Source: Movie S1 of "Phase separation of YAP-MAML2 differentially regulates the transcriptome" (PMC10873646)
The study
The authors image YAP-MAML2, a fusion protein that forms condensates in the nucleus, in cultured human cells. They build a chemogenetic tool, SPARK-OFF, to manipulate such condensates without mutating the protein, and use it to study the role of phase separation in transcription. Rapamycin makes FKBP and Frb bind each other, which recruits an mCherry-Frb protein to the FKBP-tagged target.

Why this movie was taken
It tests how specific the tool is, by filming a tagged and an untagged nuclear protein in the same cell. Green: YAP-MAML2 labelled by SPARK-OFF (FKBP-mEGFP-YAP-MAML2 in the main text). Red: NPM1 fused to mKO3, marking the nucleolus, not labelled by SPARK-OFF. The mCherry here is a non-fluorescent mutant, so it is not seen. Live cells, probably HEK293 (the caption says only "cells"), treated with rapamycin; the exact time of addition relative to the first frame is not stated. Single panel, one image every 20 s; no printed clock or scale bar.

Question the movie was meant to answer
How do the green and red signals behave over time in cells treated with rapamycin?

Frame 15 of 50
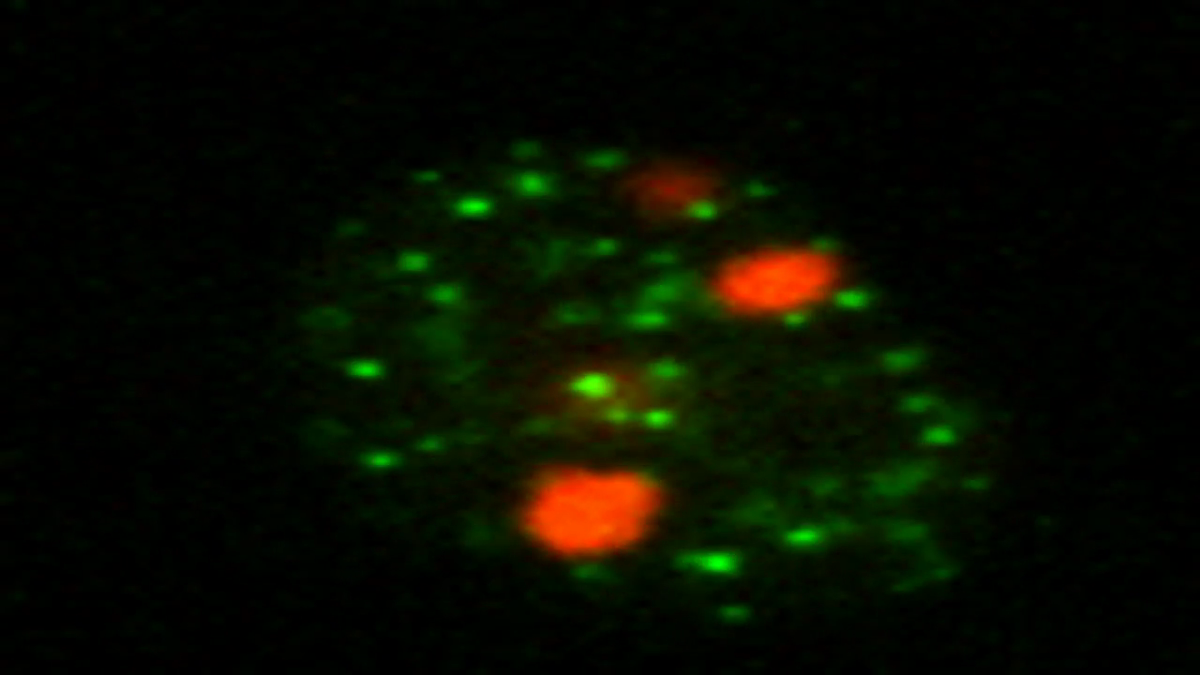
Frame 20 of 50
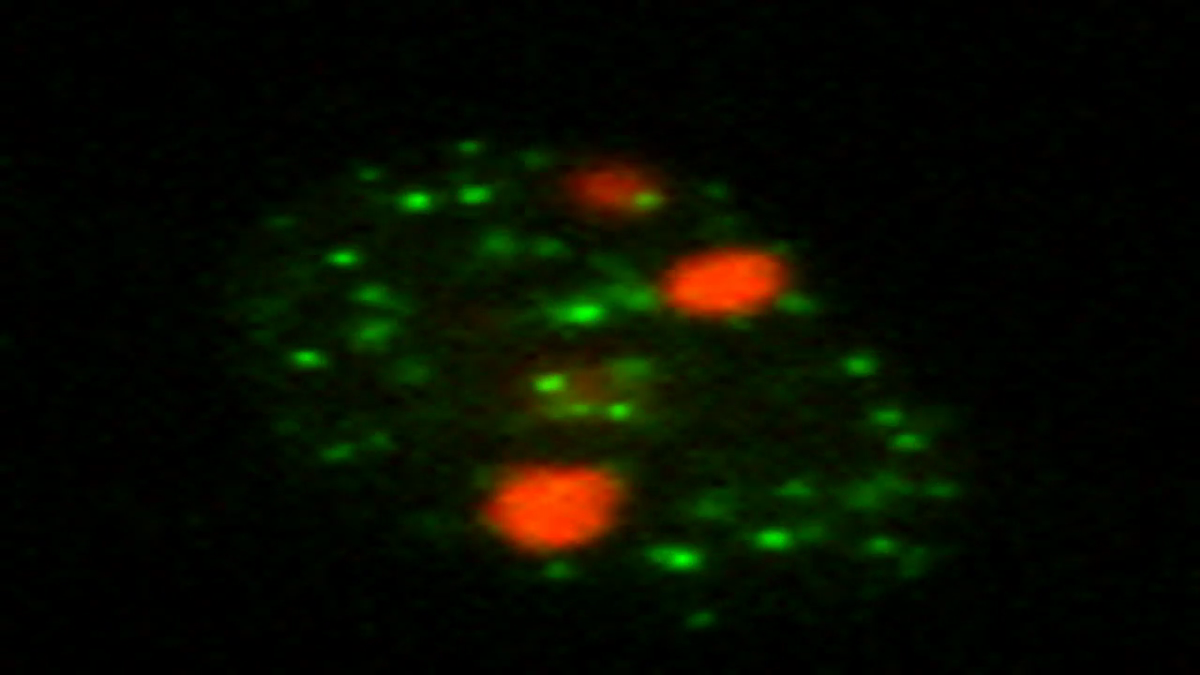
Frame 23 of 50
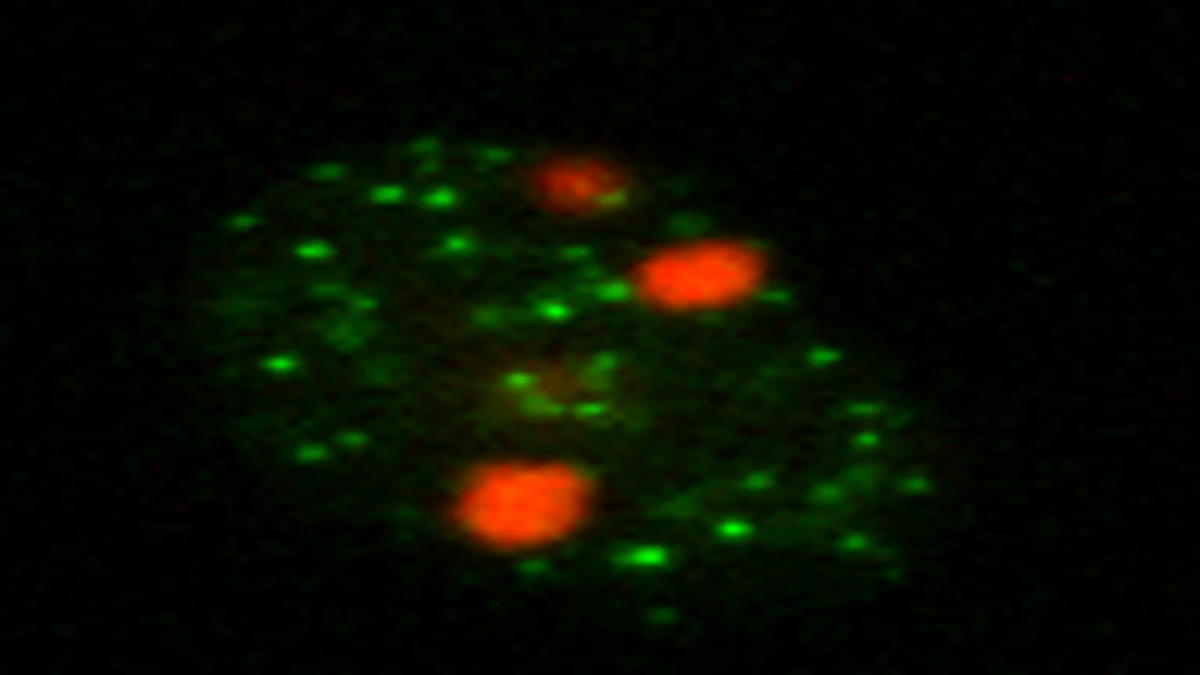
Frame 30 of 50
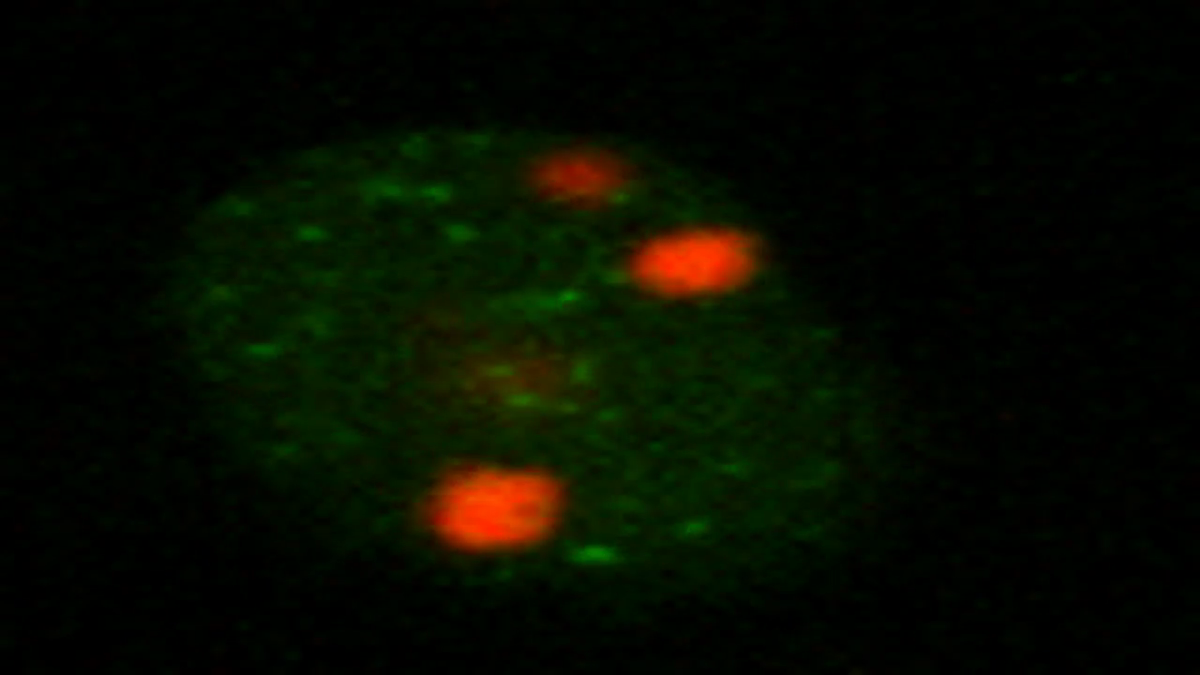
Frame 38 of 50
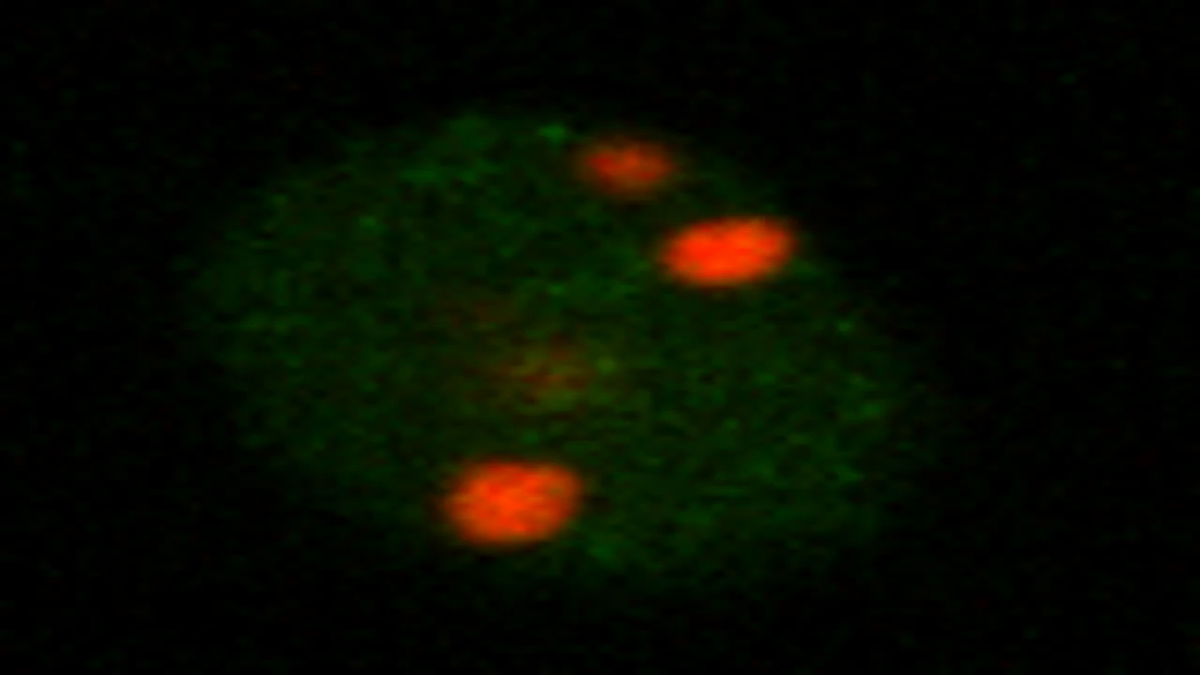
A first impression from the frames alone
A long plateau ends in nearly synchronous dissolution of bright and dim condensates. Seen in frames: puncta persist through frame 23, weaken together from frame 25, and are mostly gone by frames 30-34 while the nuclear haze rises. Earlier notes found similar fractional losses for bright and dim puncta. Established: in a simple two-phase system at equilibrium, rising solubility should raise the dilute concentration as condensed protein falls. Inference: the almost flat pool before the drop suggests either late drug arrival or a cooperative dependence on the fraction of molecules bound by mCherry-Frb. Similar fractional loss in bright and dim puncta points to nucleus-wide control rather than erosion from each droplet surface.

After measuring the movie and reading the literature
Drug-triggered droplets vanish together after a delay
In one filmed nucleus, droplets of a cancer fusion protein stay almost unchanged for about three minutes and then most fade together within about 80 seconds; the cause of the delay is untested, late drug arrival is the simplest guess, and such S-shaped loss is already known.

What cannot be tested comes first. This is one nucleus in one movie, with no other movies. Neither the time of drug arrival nor the bound fraction was recorded, so the cause of the delay is open.

YAP-MAML2, a fusion transcription factor, gathers into nuclear condensates; rapamycin attaches a soluble mCherry-Frb and they dissolve. The first reader noticed a long quiet period and then almost simultaneous loss of bright and dim spots.

That sequence is real. The 50 file frames contain 20 distinct images, so the drop is sampled by five. Condensates hold about a quarter of the nuclear green signal until 180 s and 2% by 260 s. Total green varies by only 2.6% and the haze mirrors the loss, so protein is redistributed. Of 41 tracked spots, 38 were above 70% at 180 s, 36 were below half at 240 s and 37 below 30% at 260 s.

Two measurements qualify the claim. Half-times scatter by 34 s, wider than the 14 s expected from one shared curve plus noise, and about an eighth of the haze rise precedes the drop. 'Nearly synchronous' and 'almost flat' hold only loosely.

Bright and dim halves keep similar fractions, 43% and 41% at 220 s, and seven alternative tracking settings agree within 0.11. Shrinkage from droplet surfaces would give a gap near 0.36 if brightness meant size. Brightness in one plane also reflects focal depth; if true size makes up only 10-20% of its variance, shrinkage fits.

The plateau cannot be read as a threshold. The paper's curve for the same target, with rapamycin marked at zero, falls mostly between 1 and 3 min; the TAZ curve is similar. Both start shallowly, but neither shows a 3-min plateau. The caption gives no drug time, and Methods describe addition during the first imaging round of a related experiment. A delay and straight ramp fits nearly as well as a sigmoid, although the sigmoid is preferred. Late drug arrival is my preferred inference; cooperativity remains possible.

The paper already reports dissolution within about 3 min, constant total and a raised saturation concentration, and shows two TAZ condensates falling together. Sigmoidal loss after rapamycin-driven recruitment was published for FUS in DisCo, 2021; suppression by monovalent ligands is established theory.

Verdict: a real event of a known kind. What remains new is at most the lack of detectable brightness dependence in 41 spots of one nucleus. Z-stacks with timed drug and visible Frb would test what it means.

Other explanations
1. Cooperative or threshold dependence on bound fraction (about 25%; may coexist with delay). For: sigmoid preferred; shallow first minute in Figs 6A and 5B; DisCo loss is sigmoidal. Against: lag longer than in Fig 6A; a delayed no-threshold ramp is close. Deciding test, visible Frb with timed drug, cannot be run here.
2. Surface shrinkage with small droplets vanishing first. If brightness equals size it predicts bright-minus-dim gaps of 0.36 (0.26 to 0.46) at 220 s and 0.27 (0.19 to 0.35) at 240 s; observed 0.02 and -0.03, and -0.06 to +0.09 and -0.11 to -0.02 in the seven call-29 settings. That version is rejected in 1 nucleus. But spots are small and in one plane. If true size makes up only 10-20% of log-brightness variance the model fits; 30% is marginal (240 s lower bound -0.01); from 50% upward it is rejected. Deciding test, z-stacks, cannot be run.
3. Bleaching, defocus or protein loss: rejected by constant green total and persisting nucleoli.
4. Plateau made by repeated frames: rejected, nine distinct images show it.

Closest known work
Nearest opened: PMC7985322 (DisCo, Nat Commun 2021; passages read). Same: rapamycin recruits mCherry-FKBP to an FRB-tagged condensate protein; FUS loss is sigmoidal, tau 25-45 s; a non-fluorescent mCherry also works. Differs: FUS and CRY2olig (CRY2olig fitted by an exponential); no per-droplet brightness test in the passages read.
PMC8211317 (polyphasic linkage; passages read). Same: monovalent ligands suppress phase separation; suppressor ligands raise the dilute concentration. Differs: equilibrium theory.
PMC10873646 (source; opened): same dissolution at 1-min steps, Fig 6A.
PMC10375881 and PMC12107180: search listing only, not opened.
Left as new: at most, a per-punctum measurement that fractional loss did not depend detectably on brightness, in 1 nucleus.

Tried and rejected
Repeated frames as cause of the plateau; bleaching, defocus or protein loss; no-lag exponential and linear loss (SSE 0.041 and 0.037 against 0.0007); a spatial wave (no significant trend); dim-first loss under brightness = size, then weakened by focal-depth mixing. A tertile split at 200 s showed dim puncta lagging (1.0 against 0.69 and 0.76); a half split without the faintest did not (0.79 and 0.79). In all 7 settings the dim half kept slightly more at 240 s (0.02-0.11), opposite to surface shrinkage; the settings share the same data, and the a check interval includes zero.

